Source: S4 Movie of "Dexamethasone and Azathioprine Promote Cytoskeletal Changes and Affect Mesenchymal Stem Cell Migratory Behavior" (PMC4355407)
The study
The authors culture mesenchymal stem cells isolated from human term chorionic membranes (placenta), with or without azathioprine or dexamethasone, two drugs used for inflammatory bowel disease, and examine viability, shape, actin, adhesions and migration.

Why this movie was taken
It is the control of the migration assay, in standard medium without drug or vehicle. Cells were detached with trypsin, replated on fibronectin-coated (2 µg/ml) glass-bottomed dishes for 1 h, then filmed by phase-contrast microscopy with a 10x objective. Single panel, no fluorescent marker. One frame every 10 min for 20 h; the printed clock runs from 01:00 to 21:00, apparently hours:minutes. The coloured dots and lines are overlays that appear to mark tracked cells and their paths; the paper does not explain these colours for the movie, and not every cell is marked. No scale bar is visible. The caption cites Fig. 5B, but the matching trajectory plot seems to be Fig. 7B.

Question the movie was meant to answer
How do individual untreated cells behave and move over 20 h after replating on fibronectin?

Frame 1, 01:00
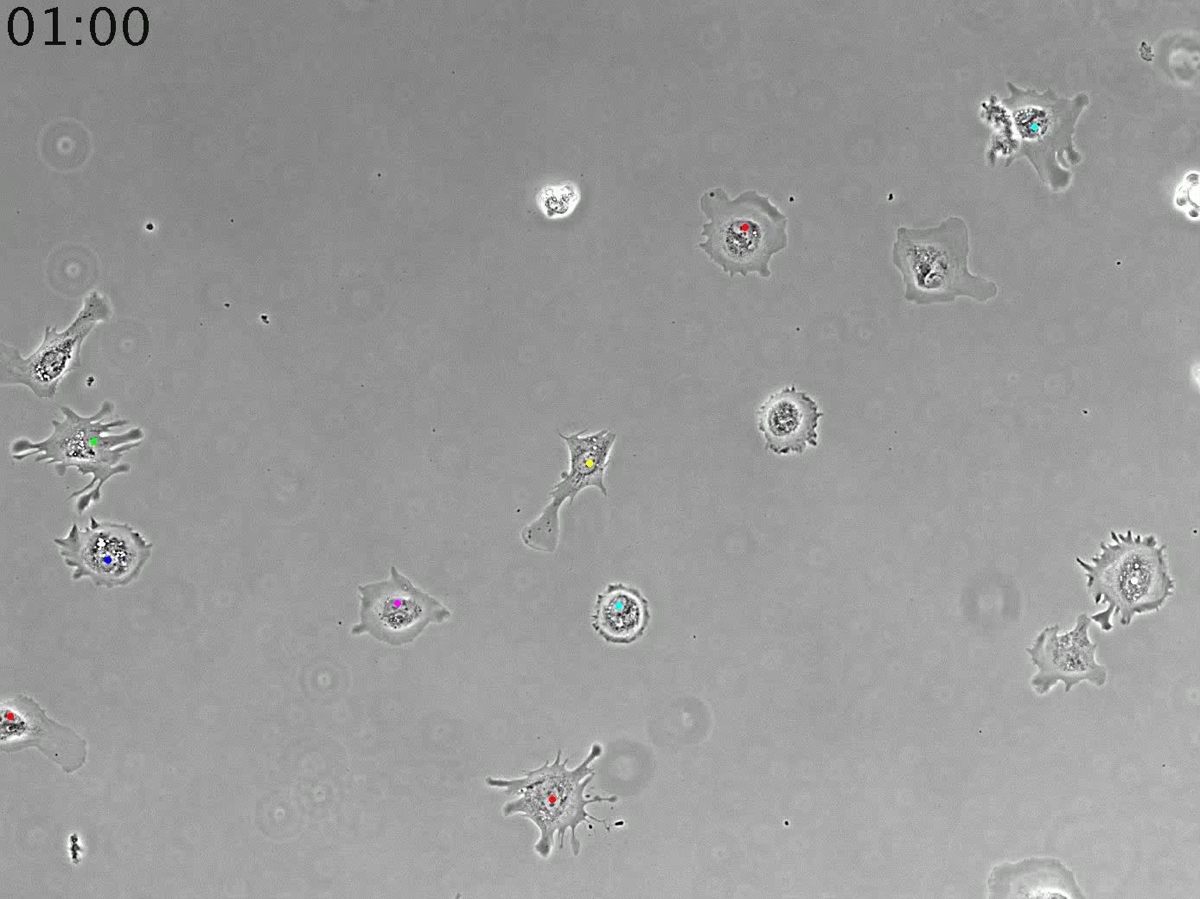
These are mesenchymal stem cells from the human chorionic membrane, adherent fibroblast-like cells that trypsin has released from their dish and that must now rebuild their grip on a new surface. In such cells, integrins are known to bind fibronectin and couple it to actin: polymerizing actin pushes the edge outward as thin lamellipodia or spikes, new adhesions anchor it, and myosin II contraction pulls the body along and frees the rear. A cell migrates once one side dominates. The movie asks how untreated cells spread, polarize and move over 20 h, as a baseline for the drugs.

About an hour after replating, the cells are attached but at different stages of spreading. Some are still nearly round with a short spiky rim, others have laid a thin, flat lamella around a thick granular center, and several extend many arms, some bulb-tipped, in competing directions. A few are already asymmetric, with one broad extension that could become a leading edge, though a still frame cannot show direction. The compact, phase-bright cells are probably poorly attached or dying. Most cells sit far apart, so early behavior should mainly reflect each cell's own adhesion and cytoskeleton. Why they differ is unclear; uneven recovery from trypsin or varied attachment times are possible.

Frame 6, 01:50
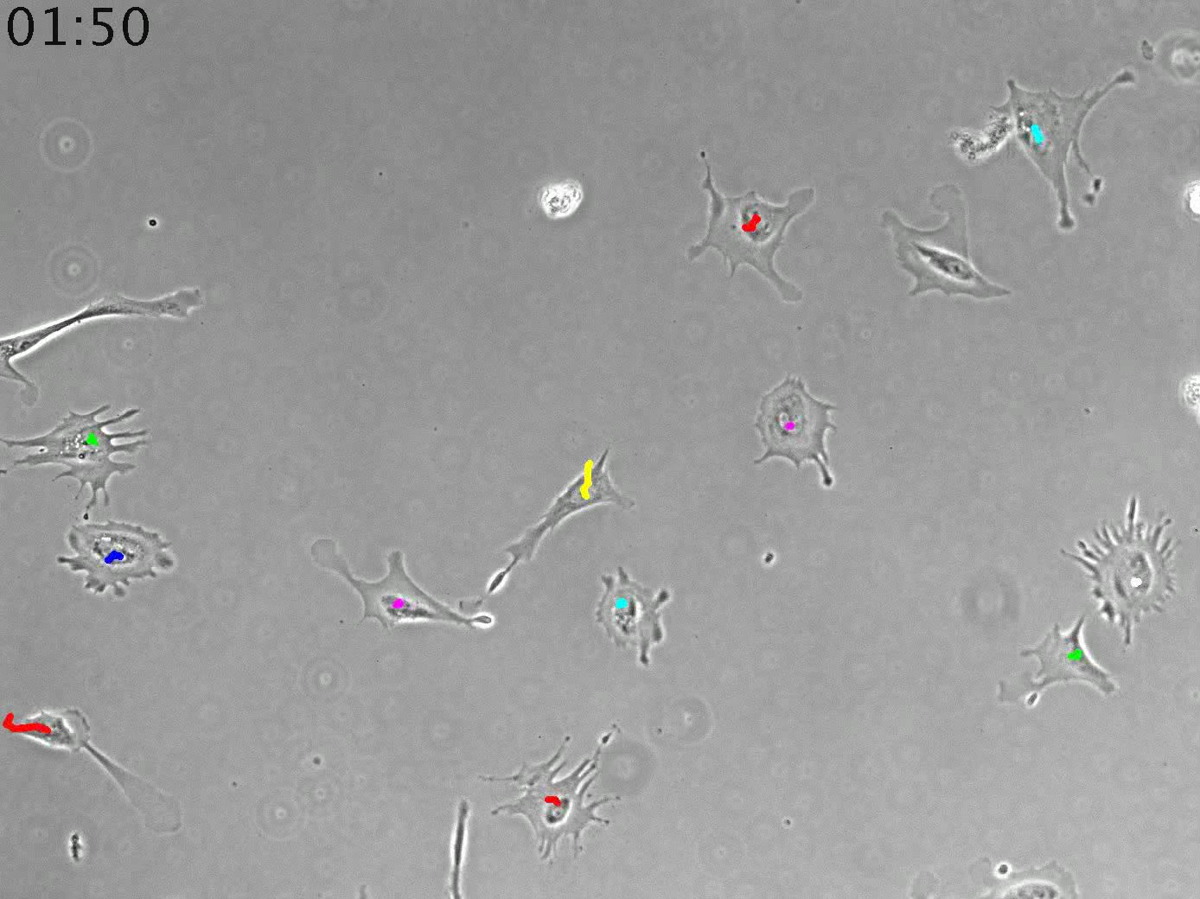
The cells are passing from spreading to polarizing, and most are changing shape faster than they travel. The two roundest tracked cells flatten into angular outlines with short arms, and their granular centers become less contrasty as they thin. Other cells pull their edges in between a few growing arms. This fits actin protrusion at well-anchored corners and myosin contraction between them, though neither is visible here.

Tracks stay short where several arms compete: the multi-armed and radially spiked cells remain almost in place. Where one axis wins, the cell elongates or moves. At the left, one cell becomes a long spindle, and the cell below advances into the field behind a broad fan on a thin stalk, its protrusion leading its body.

The central cell's long process came close to, perhaps touched, a neighbor's arm around 01:30; a small gap now separates them. Contact-triggered retraction is possible, but one encounter cannot show it.

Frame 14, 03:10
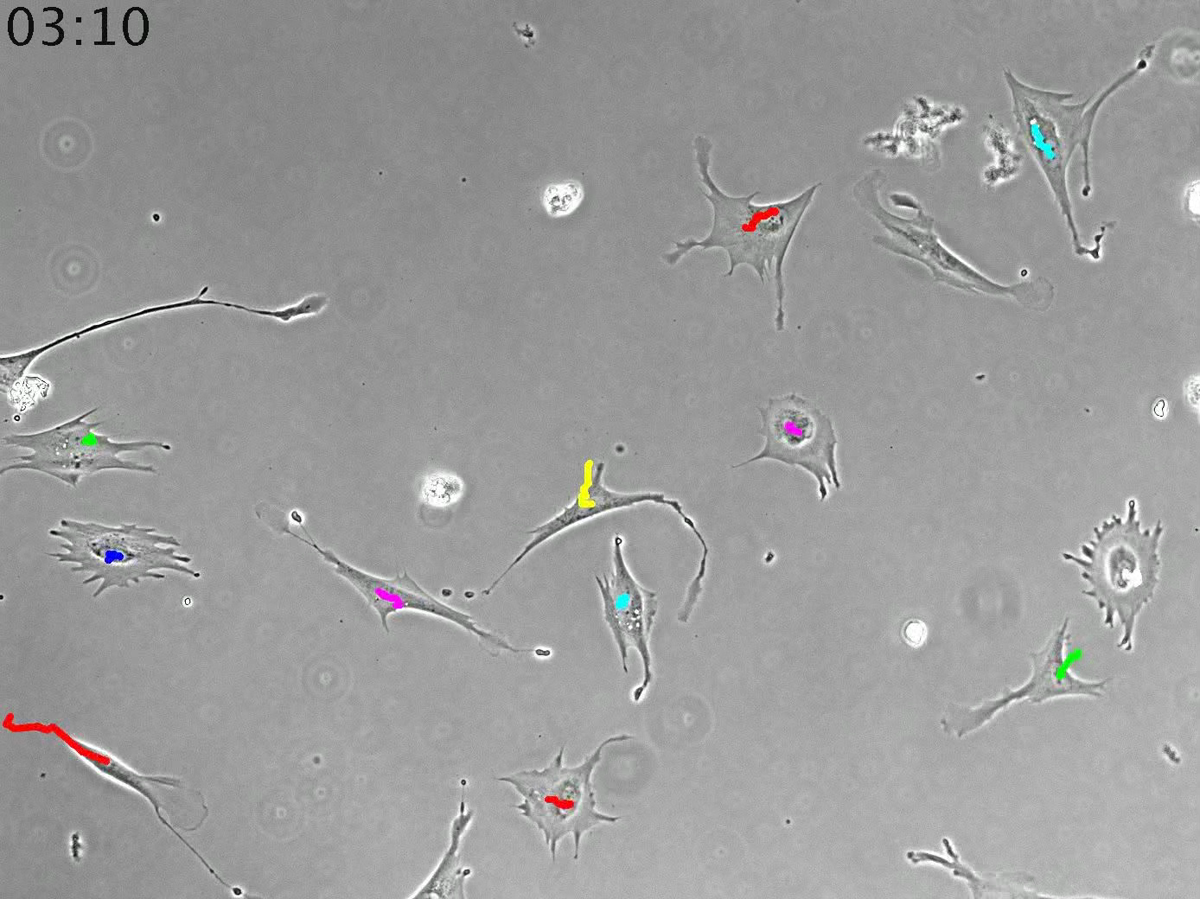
Polarization is advancing: most cells now invest in one or two opposed arms, though choosing an axis does not yet mean traveling along it. The cell near the middle with two fan-tipped arms draws in its side projection and becomes a spindle, yet its body barely shifts. Its outer tip spreads, collapses to a bulb and spreads again within tens of minutes, probably because protrusion keeps restarting while adhesions fail to hold.

The lower-left cell remains the clearest traveler. Its body elongates as it follows the extended front; the old fan narrows into a thin strand while a new lamella opens beside it, so the leading edge is being rebuilt. The spindle at the left edge mainly lengthens its process, which thins and beads.

The central cell first shortens the arm near its neighbor and grows a long, curving one opposite, consistent with contact-triggered repolarization. The first arm later reaches back, so the response is not lasting. Radially spiked cells still stay nearly in place. Attachment itself is not finished: a round, phase-bright cell settles onto bare substrate toward the right at about 02:10 and has not yet spread.

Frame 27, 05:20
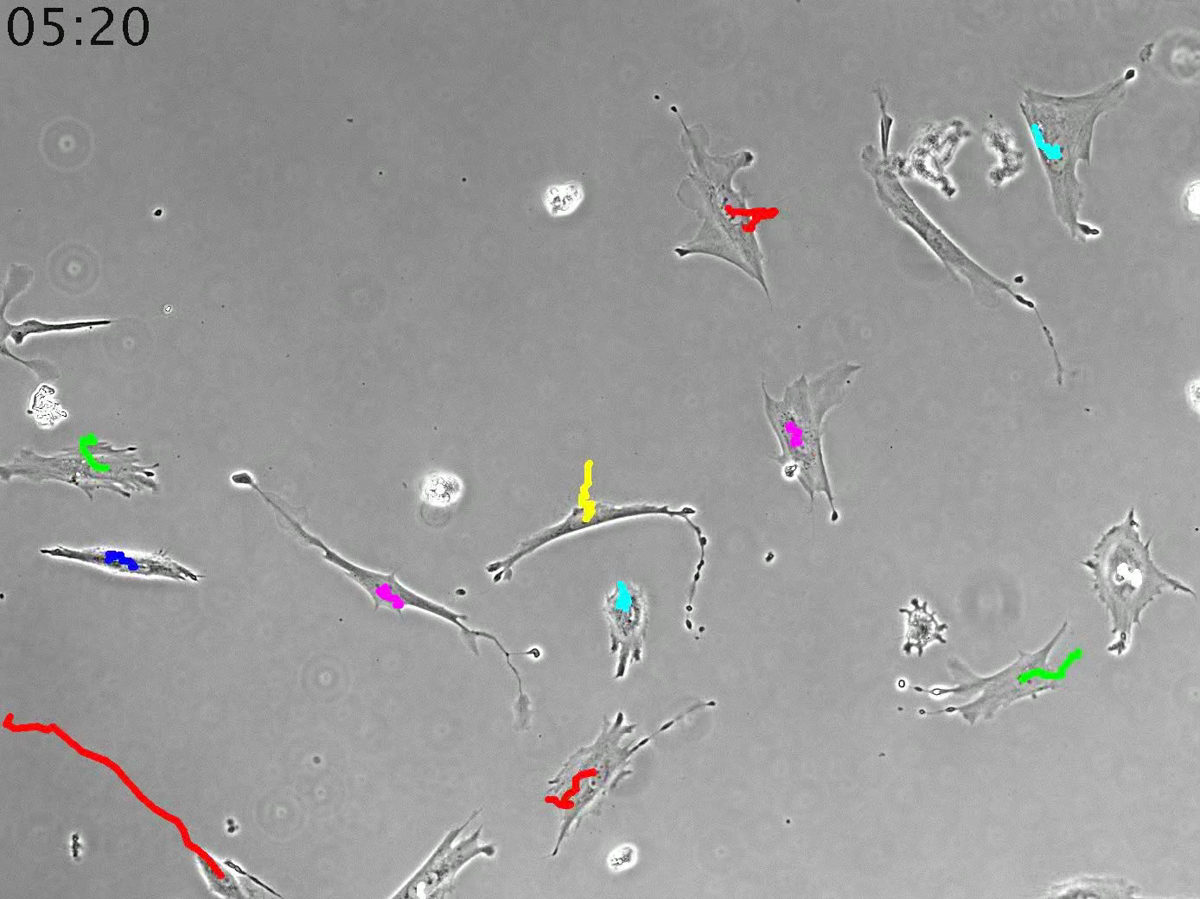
The cells are now resolving competition between arms mainly by withdrawing the losers, probably through adhesion release and myosin contraction. One radially spiked cell at the left pulls in its flanks between about 04:00 and 05:00 and becomes a thicker, phase-bright spindle that has hardly moved; this could be polarization or partial loss of grip. The star-shaped cells above and below center also elongate. The lower one shifts toward its new long arm, so here polarity does yield displacement. An axis can also be lost: the small spindle below the central cell shortens its arms after 04:30 and is a ragged oval by 05:20.

The lower-left cell keeps traveling, but its side lamella collapsed and was reeled in while the body followed the thin strand, so that lamella was not the lasting front I suggested. The spindle at the left edge withdraws its long process and spreads fans near its body: reach without firm anchorage did not become migration. The central cell's curved arm thins and beads, probably also failing.

The round cell that settled toward the right at 02:10 stays phase-bright until about 04:00, then pushes out a dark, spiky rim. It is alive, and took about two hours to begin spreading.

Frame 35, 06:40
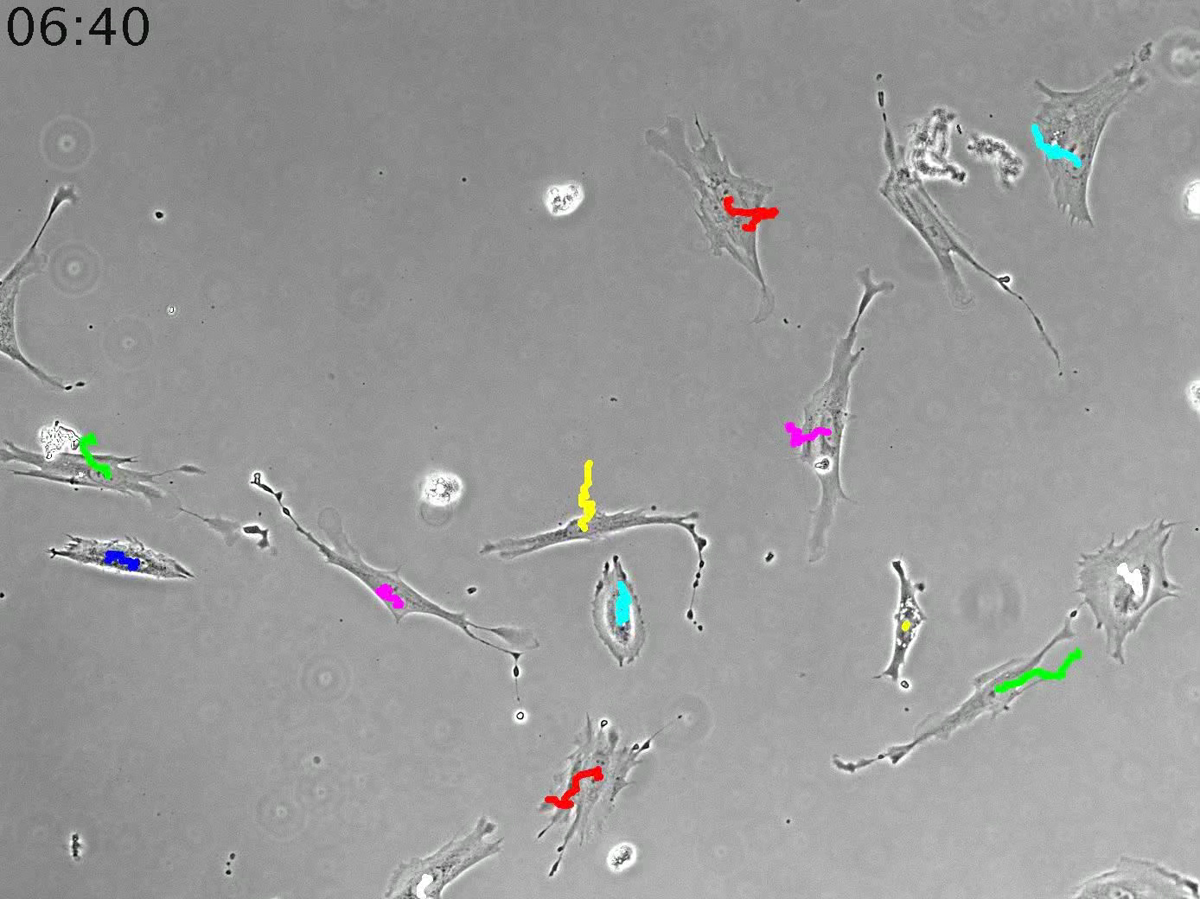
Protrusion is now being converted into travel in some cells, and only where one end stays anchored. The spread cell right of center draws its body into a long bipolar spindle and shifts modestly sideways. The tracked cell at lower right replaces two bulb-tipped arms with one long process pointing away from its spiky-rimmed neighbor, and its body follows. Its rear arm and that neighbor's lamella touch from about 05:50 to 06:20 and then part. The new front was already forming by 05:40, so contact may have reinforced the direction but did not start it. The fastest traveler has left the field.

Elsewhere reach fails. The left radially spiked cell sends out a fan on a thin stalk by 05:50, but the fan collapses to a dark bulb near a neighbor's arm by 06:30. That arm's tip shrank too, without clear contact; the failed fan now hangs by a strand that may have parted, probably after adhesion loss. The phase-bright spindle below barely moves.

The late-settling cell keeps spreading, becomes a small spindle by 06:30 and is now tracked. It passes through the same stages as its neighbors a few hours behind them.

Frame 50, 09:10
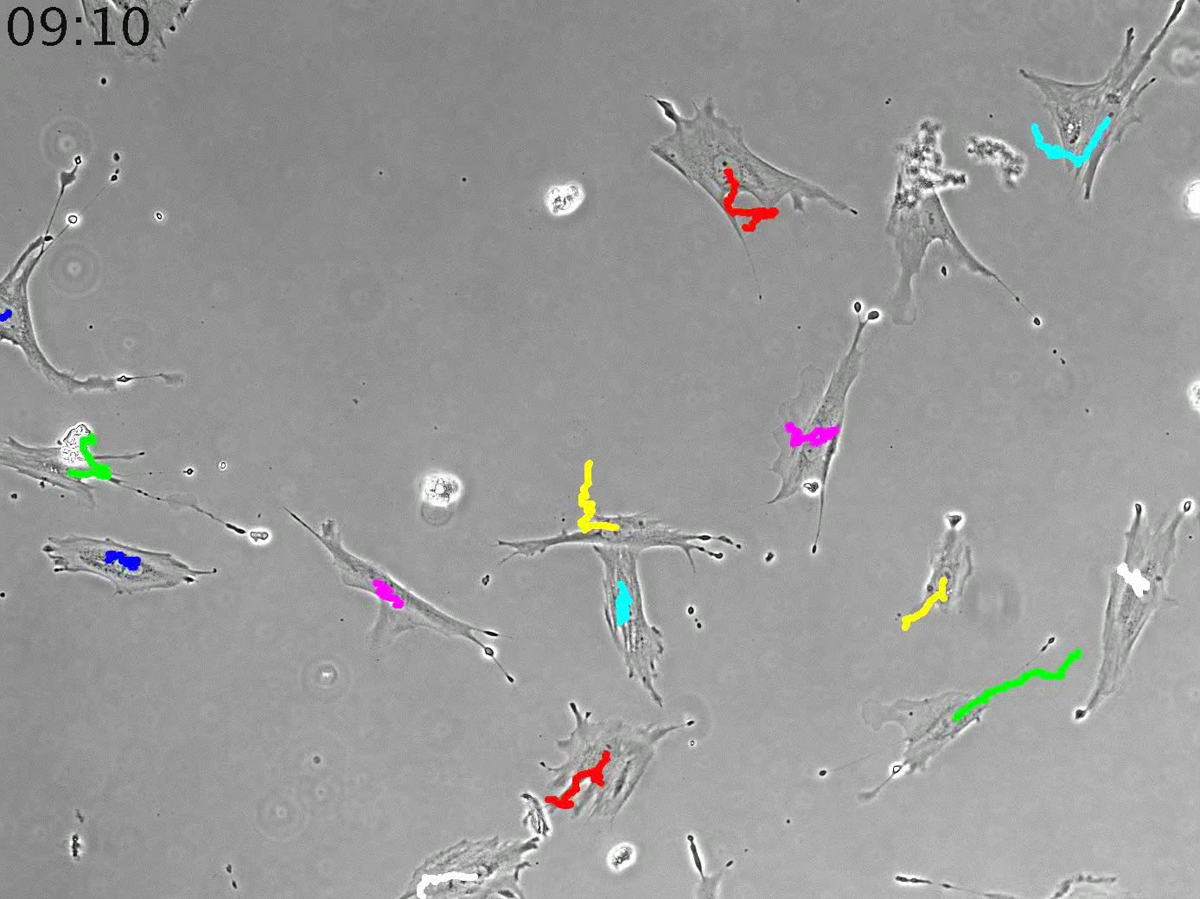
The cells are now meeting and reshaping around one another, with differing outcomes. The left radially spiked cell's strand had not parted, as I suggested: its fan revives and by 07:30 reaches the central-left spindle, which spreads a lamella toward it. Afterward both withdraw. The spindle draws back without moving its body, and the spiked cell shifts slightly away on a thinning thread, leaving a rounded remnant near its tip. This resembles contact inhibition of locomotion, though the fan had already been failing. By contrast, the compact central cell lengthens until one end abuts its neighbor's flank and stays there for about an hour.

Travel still requires release behind and a renewed front. The lower-right traveler breaks from its rear strand, leaving a fragment, pulls in its long process and opens a broad lamella. The late attacher throws out a side arm by 07:30 and its body shifts that way by 08:00, then slows. The phase-bright spindle flattens in place, favoring recovering adhesion.

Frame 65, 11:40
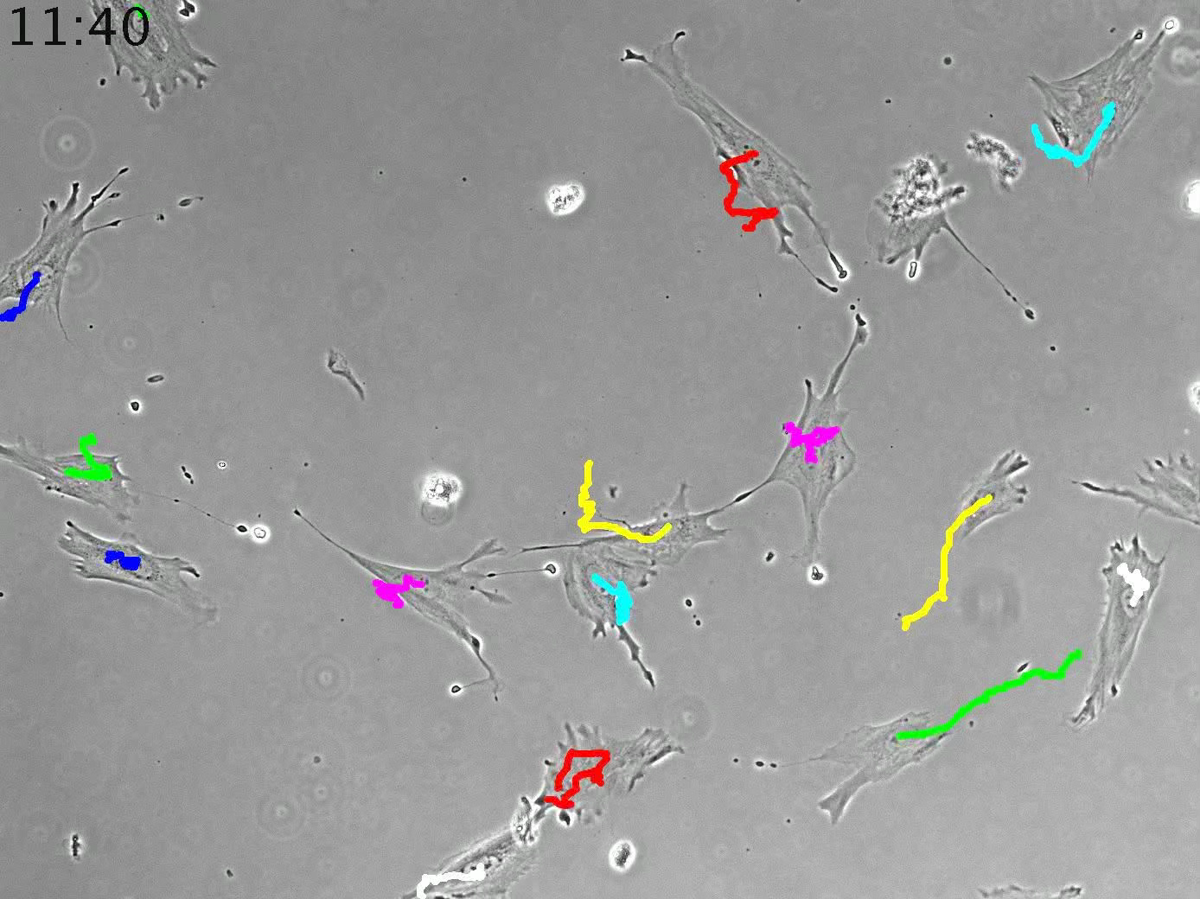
The cells are now building contacts that outlast a single touch, which weakens contact inhibition as a general rule here. The right-of-center cell spreads a broad lamella toward the central spindle by 10:20. The two tips meet by 10:50 and still appear joined at 11:40, although the bridge has thinned to a strand. This suggests adhesion between the cells under tension, but phase contrast cannot separate a junction from overlapping membranes. The central spindle's body moves toward this contact, while its partner hardly travels and spreads on its free sides. On the central spindle's other side, the left spindle's new arm also reaches it around 10:00, and the compact cell against its flank broadens and shifts along it.

Travel still follows settled polarity. The late attacher moves steadily behind a broad front. At the upper left edge, a cell advances as it pulls in its competing lower arm after 10:50. The lower-right traveler slows, and the star-shaped cell below center doubles back, so direction persists only temporarily.

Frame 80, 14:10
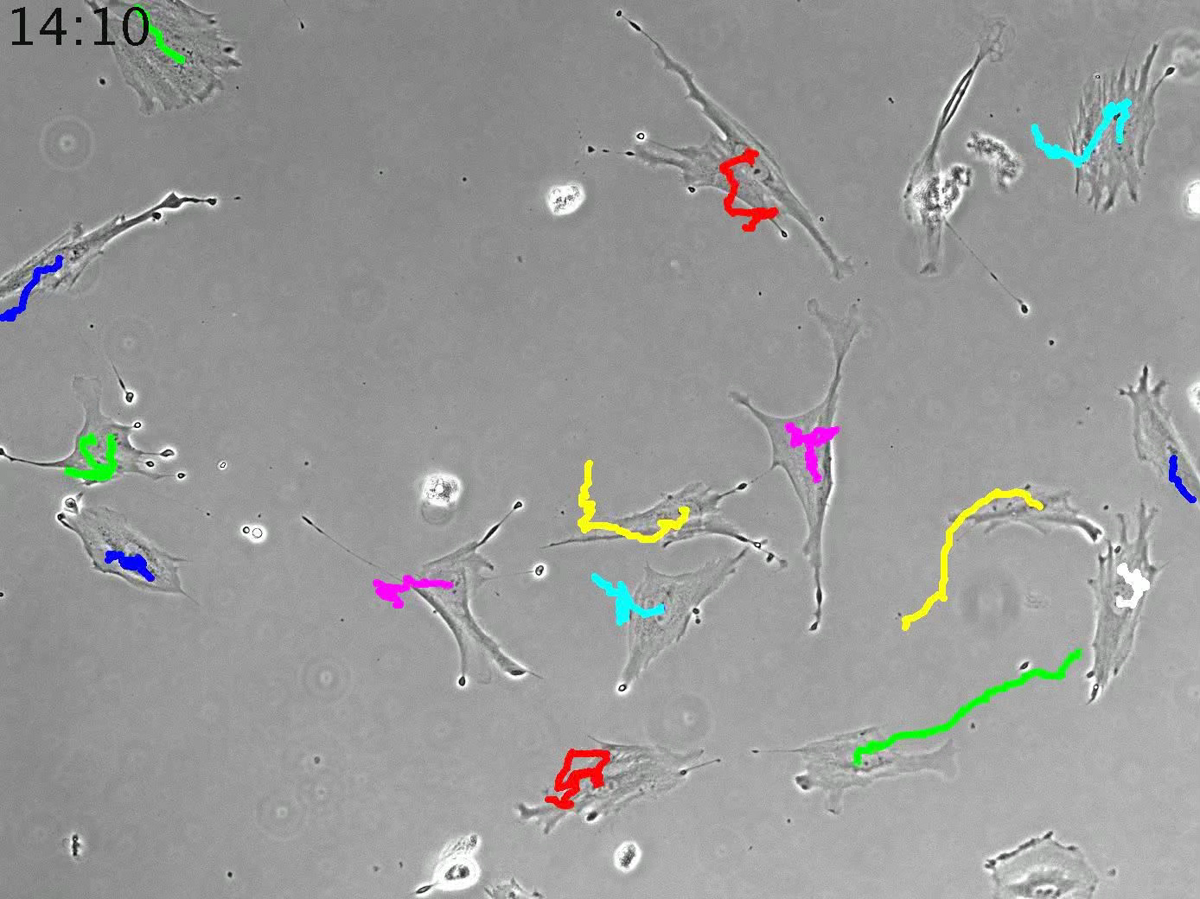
The cells are stretching their contacts thin without yet giving all of them up, and one cell leaves migration to divide. The strand joining the central spindle to the right-of-center cell still holds. Around 13:10 the spindle pushes a lamella along it almost to its partner, then draws back, and by 14:10 only a hair-thin thread with a bulb remains, probably a membrane tether stretched by contraction. The compact cell comes off the spindle's flank by about 13:30, yet arms of the two nearly meet again at 14:10. The left spindle has lost its contact, but its body shifts toward the group after 13:40, trailing a thin thread. Separation does not mean general repulsion.

Directions keep being renegotiated. The late attacher curves toward a neighbor's flank. The lower-right traveler's front nearly meets the star-shaped cell's tip at 12:30 and again at 13:30, then draws back, and a lamella opens at its rear by 14:10, possibly contact-triggered repolarization. The left radially spiked cell returns to many arms.

Below the star-shaped cell, the neighbor it was joined to lets go after 13:40 and is a phase-bright sphere by 14:10. Its dark center already looks double, so this is mitotic rounding, probably at anaphase. In other cells, focal adhesions are disassembled at mitotic entry to allow such rounding (PMC9106588).

